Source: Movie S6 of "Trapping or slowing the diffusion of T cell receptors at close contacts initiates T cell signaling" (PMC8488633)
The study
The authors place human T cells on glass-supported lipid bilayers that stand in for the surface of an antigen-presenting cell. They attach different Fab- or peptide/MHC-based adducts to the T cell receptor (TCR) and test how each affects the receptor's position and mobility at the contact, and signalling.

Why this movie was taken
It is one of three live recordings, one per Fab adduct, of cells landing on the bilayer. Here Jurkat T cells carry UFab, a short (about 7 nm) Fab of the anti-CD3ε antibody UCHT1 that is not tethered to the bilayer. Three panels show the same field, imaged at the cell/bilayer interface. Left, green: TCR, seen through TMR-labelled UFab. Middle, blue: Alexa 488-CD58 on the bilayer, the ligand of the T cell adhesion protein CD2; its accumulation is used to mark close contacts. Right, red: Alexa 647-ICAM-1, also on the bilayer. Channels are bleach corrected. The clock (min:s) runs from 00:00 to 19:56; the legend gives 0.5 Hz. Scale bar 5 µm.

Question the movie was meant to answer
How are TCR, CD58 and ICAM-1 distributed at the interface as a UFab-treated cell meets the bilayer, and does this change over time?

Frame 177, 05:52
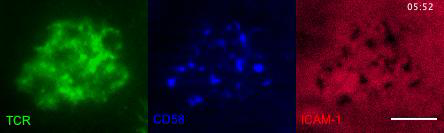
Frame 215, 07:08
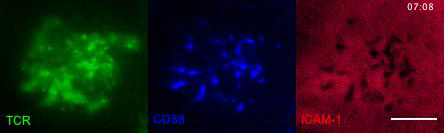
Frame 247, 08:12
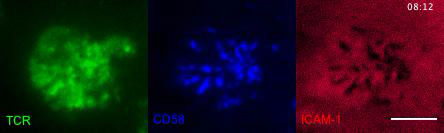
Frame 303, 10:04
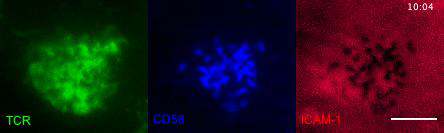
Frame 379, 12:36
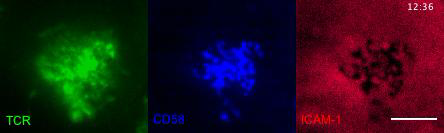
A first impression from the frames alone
CD58 close contacts and untethered TCR are gathered centrally although the bilayer carries no TCR ligand. Frames: between 06:30 and 10:04 the left CD58 islands, their ICAM-1 holes and overlying TCR streaks move inward and join a central mesh. From 07:08 to 08:12 they cover about 1.4-1.7 µm while the nearby TCR edge retracts only 0.4-0.6 µm (notes). Known: in other T cells, ligand-bound receptor clusters are carried inward by actin flow. Inference: CD2-CD58 clusters couple to flow, and TCR is either trapped in them or linked to actin itself. An unanchored receptor would need no external grip to be carried. UFab binding could also trigger enough signalling to start the flow.

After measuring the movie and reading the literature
Adhesion patches and T cell receptors gather centrally
In one filmed T cell whose receptors carry a short antibody fragment not tethered to the artificial membrane below, adhesion patches and the receptor pattern over them drift together towards the middle of the contact, as the paper already reports.

What moves these patches was not tested: no actin label, CD2 mutant, drug, live membrane dye or calcium trace exists for this cell, and only one UFab time-lapse is available. What follows describes one cell.

The cell lands, spreads and dots its contact with CD58 patches, each matched by a hole in ICAM-1. From about 06:30 the outer left patches travel inward and merge into a central mesh. All 16 tracked left patches starting 2-6 µm out go inward, median 0.54 µm/min, with 19 of 20 ICAM-1 holes and 18 of 21 TCR spots on that side. The reader's 1.4-1.7 µm holds for two of 11 followed peaks; the rest move 0.26-1.16 µm, while the nearby TCR edge retracts 0.3-0.8 µm.

The TCR pattern follows the patches, loosely. Its fine pattern correlates with CD58 at about 0.6, and mean flow is equal in paired windows, though window by window agreement is modest, r = 0.38. One fast island outran its own hole and TCR. Off the patches, TCR moves inward in 3 of 10 windows, on them in 40 of 55 (p = 0.020), but the off-patch windows have weaker contrast. CD58 becomes over six times brighter centrally than at 3-4.5 µm, TCR just over two.

The other movies are consistent without being decisive. Tethered Fab (S5) gives inward TCR, with CD58 measured slower. The long untethered Fab (S7) excludes TCR from CD58, yet CD58 still drifts in weakly, so patch transport may not need UFab signalling.

The best account is cortical transport of CD2-CD58 contacts, in which UFab-slowed TCR is enriched. 'Trapped' is too strong: at the paper's 0.014 µm2/s in contacts, a receptor leaves a patch in seconds, so the pattern is probably maintained by exchange unless receptors cluster. Actin is inferred; our 9 nm/s is well below the 88 nm/s flow in Jurkat cells on tethered anti-CD3. Signalling as the start is plausible, but only about a quarter of UFab cells trigger. Contact contraction and direct TCR-actin linkage remain open.

The paper states the finding in the S6 legend and the text, and Figs 1-4, S2, S3 and S7 supply the context. Only the speeds and off-patch comparison are added here. Confirmed, already reported, mechanism open.

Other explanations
1. TCR linked to actin itself, CD58 incidental (0.15). For: equal mean speed of TCR and CD58. Against: TCR moves in 3 of 10 CD58-poor windows only, with low contrast; not excluded.
2. Contraction of the contact or membrane (0.2, may add). For: TCR footprint falls 52 to 42 µm2 in frames 196-376; most islands (9 of 11) do not clearly outrun the 0.3-0.8 µm edge by a wide margin. Against: two islands do; CD58 centralises far more than TCR. Decisive test, a live membrane dye, absent.
3. Closer membrane brightens TCR over islands in TIRF. Not excluded for the 20% enrichment. Against as sole cause: in S7 TCR is dark over CD58; fixed-time TCR/CellMask mean R about 0.1 in 22 UFab cells. Would not move islands, but could make TCR seem to follow them.
4. CD58-driven transport independent of UFab signalling. For: S7 CD58 also drifts inward weakly, and no-Fab cells trigger at about 9%. Not excluded; no no-Fab time-lapse exists.
5. New central islands: adds to radius and area; tracks show true motion.
6. Drift, splicing, display (<0.03): checks.

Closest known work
Nearest: PMC8488633 (source, opened), same observation in the same movie. Left as new: speeds, edge comparison, and the off-island test only.
PMC2912367 (opened): Jurkat TCR clusters moved inward by actin flow with weak coupling, 88 nm/s. Same transport; differs in tethered anti-CD3ε and no CD58.
PMC7295915 (opened): review; CD2 tail connects to actin via CMS/CIN85; some CD2-CD58 goes to the cSMAC, some stays in a peripheral corolla. Makes CD2 a plausible handle; no untethered Fab.
PMC7859345 (opened): nickel-lipid bilayers trigger Jurkat cells without TCR ligand; passages read do not mention inward motion; whether it applies to this bilayer was not established.
PMC11969063 (opened): close-contact review; passages read do not describe CD58 transport.

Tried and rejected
Maximum-gradient edge finder: unstable. Ensemble CD58 radius alone: confounded by new central signal. First S7 script returned nothing; rerun as a check. Right-strip drift: no usable match. First off-island test used overlapping windows (poor -0.11, n = 20); repeated without overlap; no CD58-poor windows passed on the right. S7 cell is still spreading and meets the crop edge, so its radial values are weak controls. In S5, CD58 flow is slower than TCR (-0.36 against -0.74 µm/min), against equal speed as a general rule, though its CD58 is noisy and neighbours enter. Ten searches returned no closer case; that is not proof of absence.

